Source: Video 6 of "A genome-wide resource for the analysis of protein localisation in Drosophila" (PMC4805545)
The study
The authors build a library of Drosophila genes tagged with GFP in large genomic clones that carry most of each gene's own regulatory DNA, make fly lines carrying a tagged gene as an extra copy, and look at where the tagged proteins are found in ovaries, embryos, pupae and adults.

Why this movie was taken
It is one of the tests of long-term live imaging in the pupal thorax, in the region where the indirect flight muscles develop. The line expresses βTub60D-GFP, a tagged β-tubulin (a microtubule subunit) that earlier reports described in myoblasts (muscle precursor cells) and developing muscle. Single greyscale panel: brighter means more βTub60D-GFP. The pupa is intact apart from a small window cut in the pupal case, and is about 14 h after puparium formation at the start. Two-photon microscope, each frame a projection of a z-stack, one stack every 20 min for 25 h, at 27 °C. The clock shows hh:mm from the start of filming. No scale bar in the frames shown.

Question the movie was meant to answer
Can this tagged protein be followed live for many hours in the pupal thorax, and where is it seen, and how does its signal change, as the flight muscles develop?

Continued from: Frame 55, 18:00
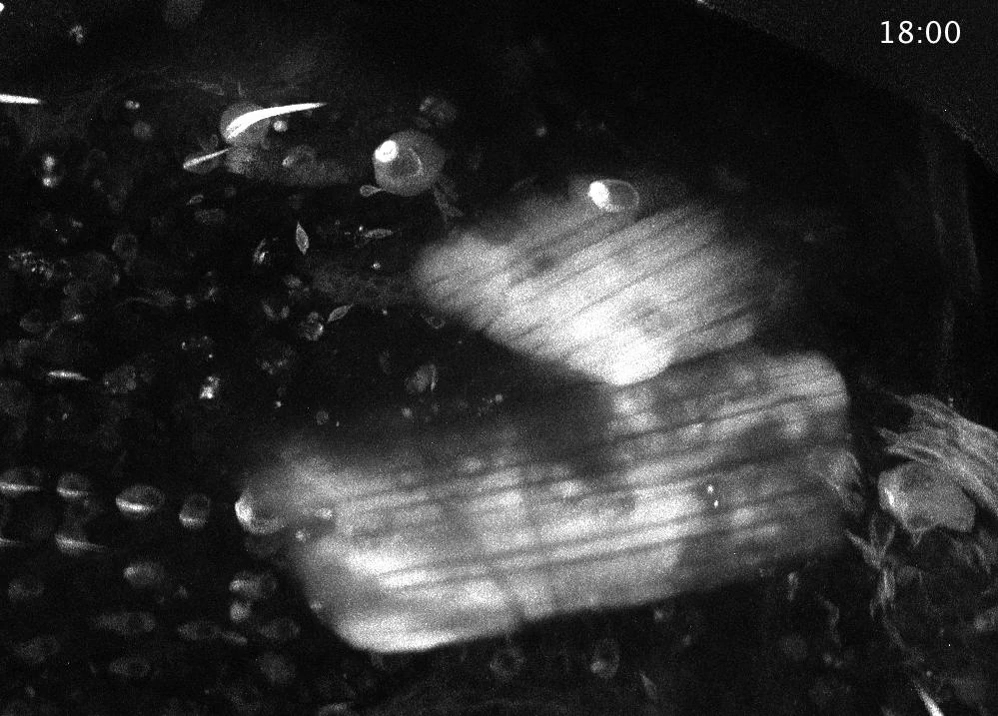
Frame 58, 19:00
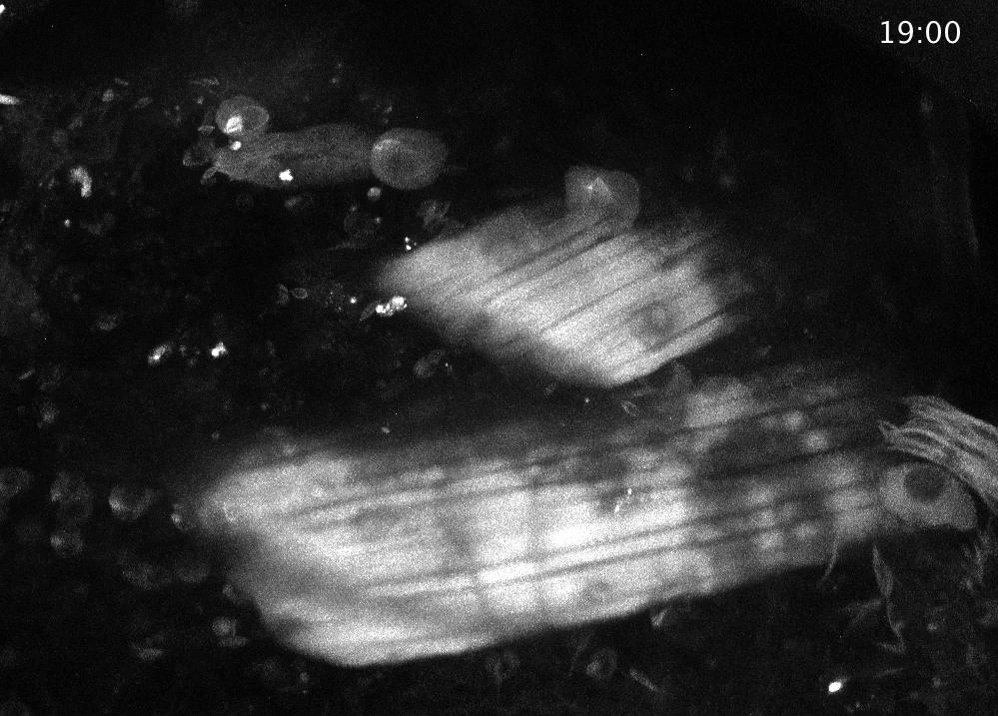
The flight-muscle fibres keep lengthening, which fits the regrowth phase proposed at 18:00. In the lower group, the end facing the bristle field advances past the nearest small bristle organ's position by 18:40 and goes on at a similar pace to 19:00. The opposite end loses its blunt outline and spreads outward until it meets or overlaps the large bristle organ, which stays in place. A deeper optical view probably exaggerates this gain, since shafts vanish around 18:20 while bristle cell bodies remain; a dim elongated body beyond the upper muscle also comes into view then. The upper muscle mainly shifts toward the bristle field, with no clear net growth.

βTub60D stays strong, and its lengthwise lanes extend into the newly visible ends, so the microtubule array probably grows with the fibres as immature myofibrils elongate. The sharp bright-to-dim step across the lower group stays nearly fixed while the ends extend, suggesting shadowing by overlying tissue rather than uneven protein distribution.

Spindle-shaped cells and bright granular ones keep changing place between stacks without visible fusion; migrating blood cells now seem likelier than a remaining myoblast supply.

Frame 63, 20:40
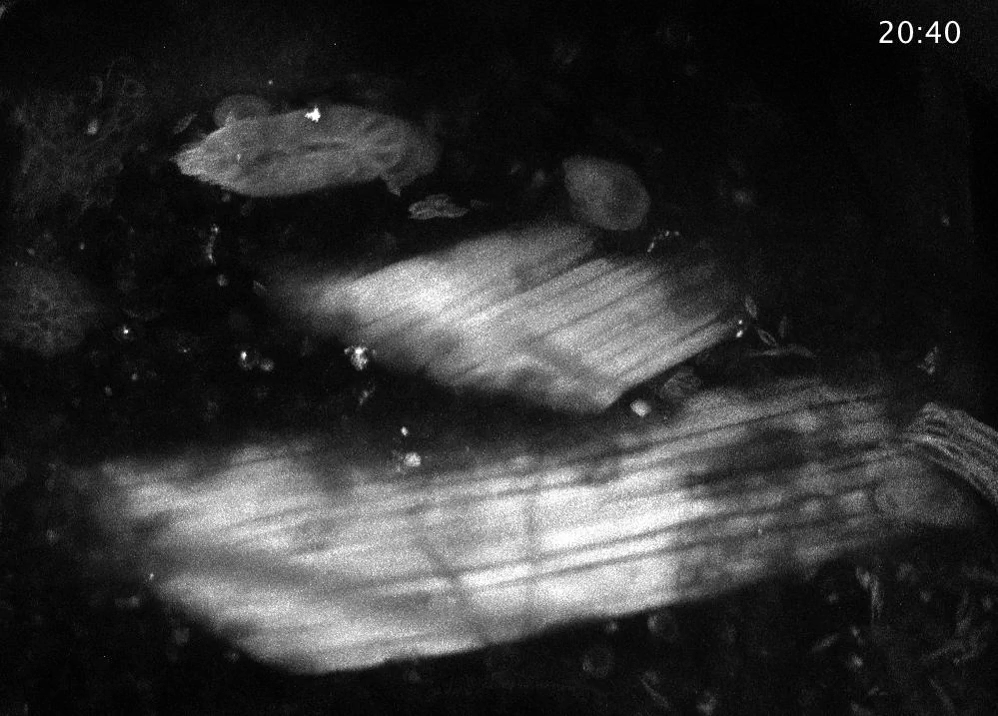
The flight-muscle fibres keep lengthening, now almost entirely toward the bristle field. In the lower group, that end advances by a similar step in every stack, while the opposite end stays where it meets the large bristle organ. The upper muscle also reaches farther at its corresponding end while its far end holds, but a sharp notch in its lower margin at 20:00, blurred again by 20:40, suggests two overlapping bodies, so its gain may be one sliding or coming into view beside the other. Nearly fixed crosswise shadows and the steady far ends argue against drift. Small bristle organs fade from view, however, so a deeper view of slanting, tapered ends probably exaggerates the gain.

βTub60D lanes run into the new length without obvious thinning, suggesting that microtubules are added or extended as the fibres grow; elongating myofibrils probably drive this, unseen. Beyond the upper muscle, a dim body becomes a streaked, leaf-shaped structure, perhaps another muscle entering this depth. Bright granular cells move through the gap between the muscles without fusing, which again favours blood cells.

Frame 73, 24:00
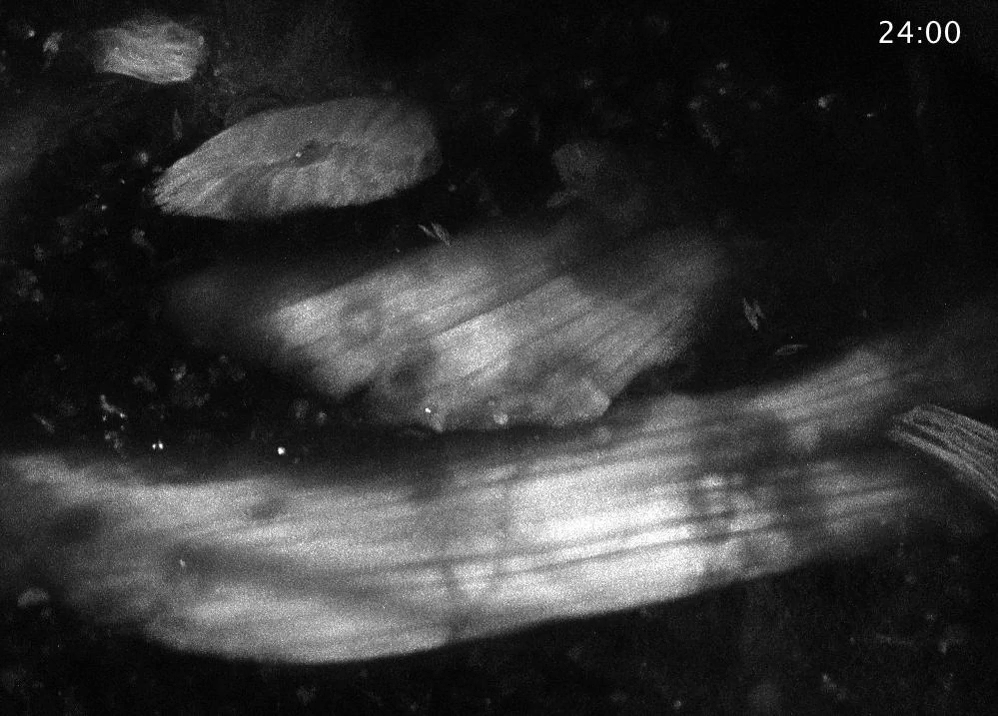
The lower flight-muscle group keeps growing, now probably at both ends. Its end facing the bristle field leaves the view by about 22:20, so its full length can no longer be measured. At the opposite end, the upper fibres extend past the large bristle organ by 23:00. That organ's cell body fades as this happens, so a deeper view of slanting fibres probably exaggerates the gain. The upper muscle's growth is less certain: its end toward the bristle field reaches farther only as a dim extension.

βTub60D still fills both muscles, and its lanes continue into the new length, as expected if microtubules keep pace with elongating myofibrils. The upper muscle's dimming is patchy, and round dark areas appear and move between stacks, so overlying bodies, perhaps free-floating fat-body cells, are likelier than protein loss.

The leaf-shaped body gains clearer, feathered streaks, and another streaked body appears beyond it by 23:00, supporting additional muscles entering this depth. The spindle-shaped cells still move without visible fusion.

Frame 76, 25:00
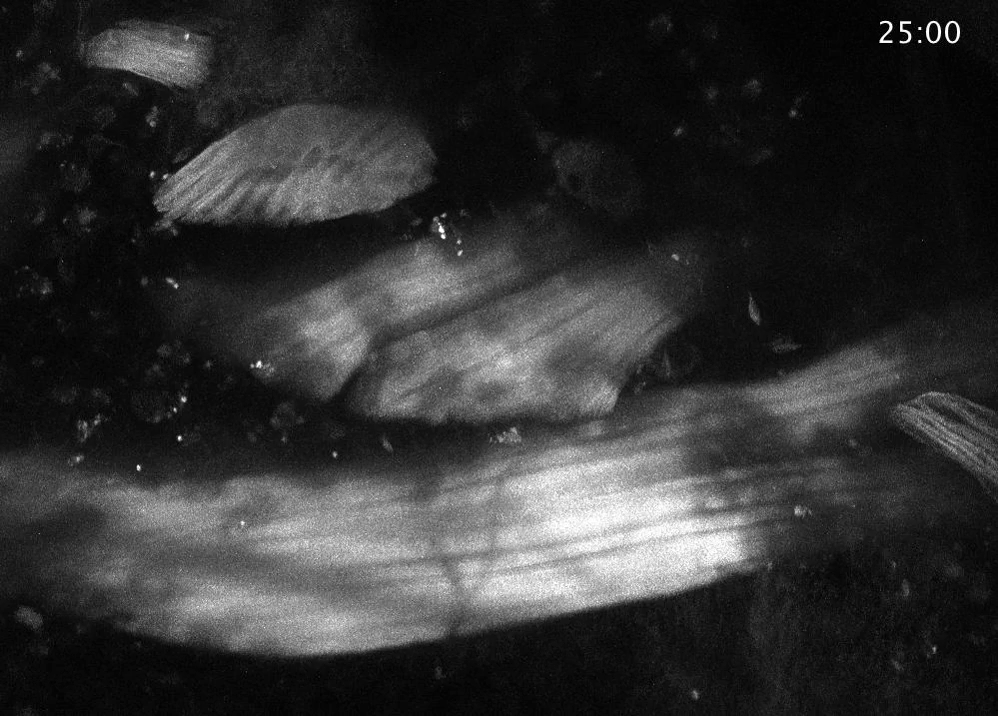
The lower flight-muscle group shows no clear further growth this hour, and its length can no longer be judged. Its lowest fibres lose bright signal at the end near the large bristle organ, leaving a blunt edge with a dim continuation. Depth or shadowing explains this better than shortening, since the fibres above still reach past it. Fine lengthwise βTub60D lanes persist, with no visible sarcomere striping. The fixed, forked dark lines could be overlying tracheae.

The upper muscle resolves into two bodies, as a notch at 24:20 becomes a long, sharp cleft by 24:40, in line with the notch seen at 20:00. So fast a change suggests overlapping muscles separating in view, not new splitting. With the leaf-shaped body, they may be dorsoventral muscles cut obliquely.

Bright granular cells shift between stacks without visible fusion, as expected of blood cells. βTub60D-GFP thus remains strong in these muscles after 25 h.

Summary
Indirect flight muscles form as myoblasts fuse with myotubes, which attach to tendon cells, compact and then regrow while building myofibrils. At 00:00, βTub60D-GFP marked three broad myotubes, probably larval templates, a shorter steeper muscle overlapping them, and many spindle-shaped, probable myoblasts. By 03:20–06:00 the templates were splitting lengthwise, and small labelled cells disappeared from the clefts, fitting fusion, though no single fusion was resolved. From about 06:00 the ends away from the bristle field drew back steadily; from about 12:20 the opposite ends retreated too, giving compact, straight-edged fibres at 14:40. The lowest fibre lost nearly half its visible length between 06:00 and 15:20, and the fibres stayed near their shortest until 16:00, about 30 h after puparium formation. From 16:40 the lower group lengthened, leaving the view by about 22:20. Other work finds the same course, about 300 µm at 16 h, 150 µm at 32 h and a threefold regrowth by 48 h (PMC6005683), but tendons and myofibrils are unlabelled here. βTub60D shifted from margin-rich, diffuse signal to lengthwise lanes, which persisted to 25:00. Changing depth exaggerated some length changes and probably brought additional muscles into view.

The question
The movie answers the question partly. Long-term imaging clearly works: βTub60D-GFP remains visible for 25 h, while fibres change shape and bristle organs grow shafts, so the tissue is evidently alive. The protein appears in probable myoblasts and myotubes (00:00), in lengthwise streaks within split fibres (08:00), in compact fibres (14:40), and in elongated muscles (19:00, 25:00). It also appears in bristle organs, whose large cells are labelled from the start. Its distribution therefore changes from diffuse and margin-rich to lengthwise arrays. Whether its amount rises or falls is not answered, because the black level jumps at 08:20 and 12:20, and depth and shadowing change between stacks. Fusion, tendon attachment and sarcomere formation are also unresolved.

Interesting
Bristle organs contain strong βTub60D-GFP, concentrated in growing shafts (14:40). The isoform may help build shaft microtubules. I am confident of the signal, less so of function; the tagged extra copy could also be misexpressed. Staining endogenous βTub60D and depleting it in bristle lineages would test this.

The fibre ends move at different times: the ends away from the bristle field retreat first, and the ends facing it retreat later and lead regrowth. The order holds when the ends are compared with nearby bristle organs, so drift alone does not explain it. Attachment or tension may mature unequally. My confidence is moderate because fibres slant through depth. Deeper stacks with tendon and membrane markers, plus laser cuts at each end, would test it.

Spindle-shaped cells keep moving after the early pool disappears, with no visible fusion (14:40). They may be blood cells, or myoblasts serving other muscles or set aside as adult precursors. My confidence in their identity is low. Blood-cell and myoblast markers, with lineage tracing, would distinguish these.

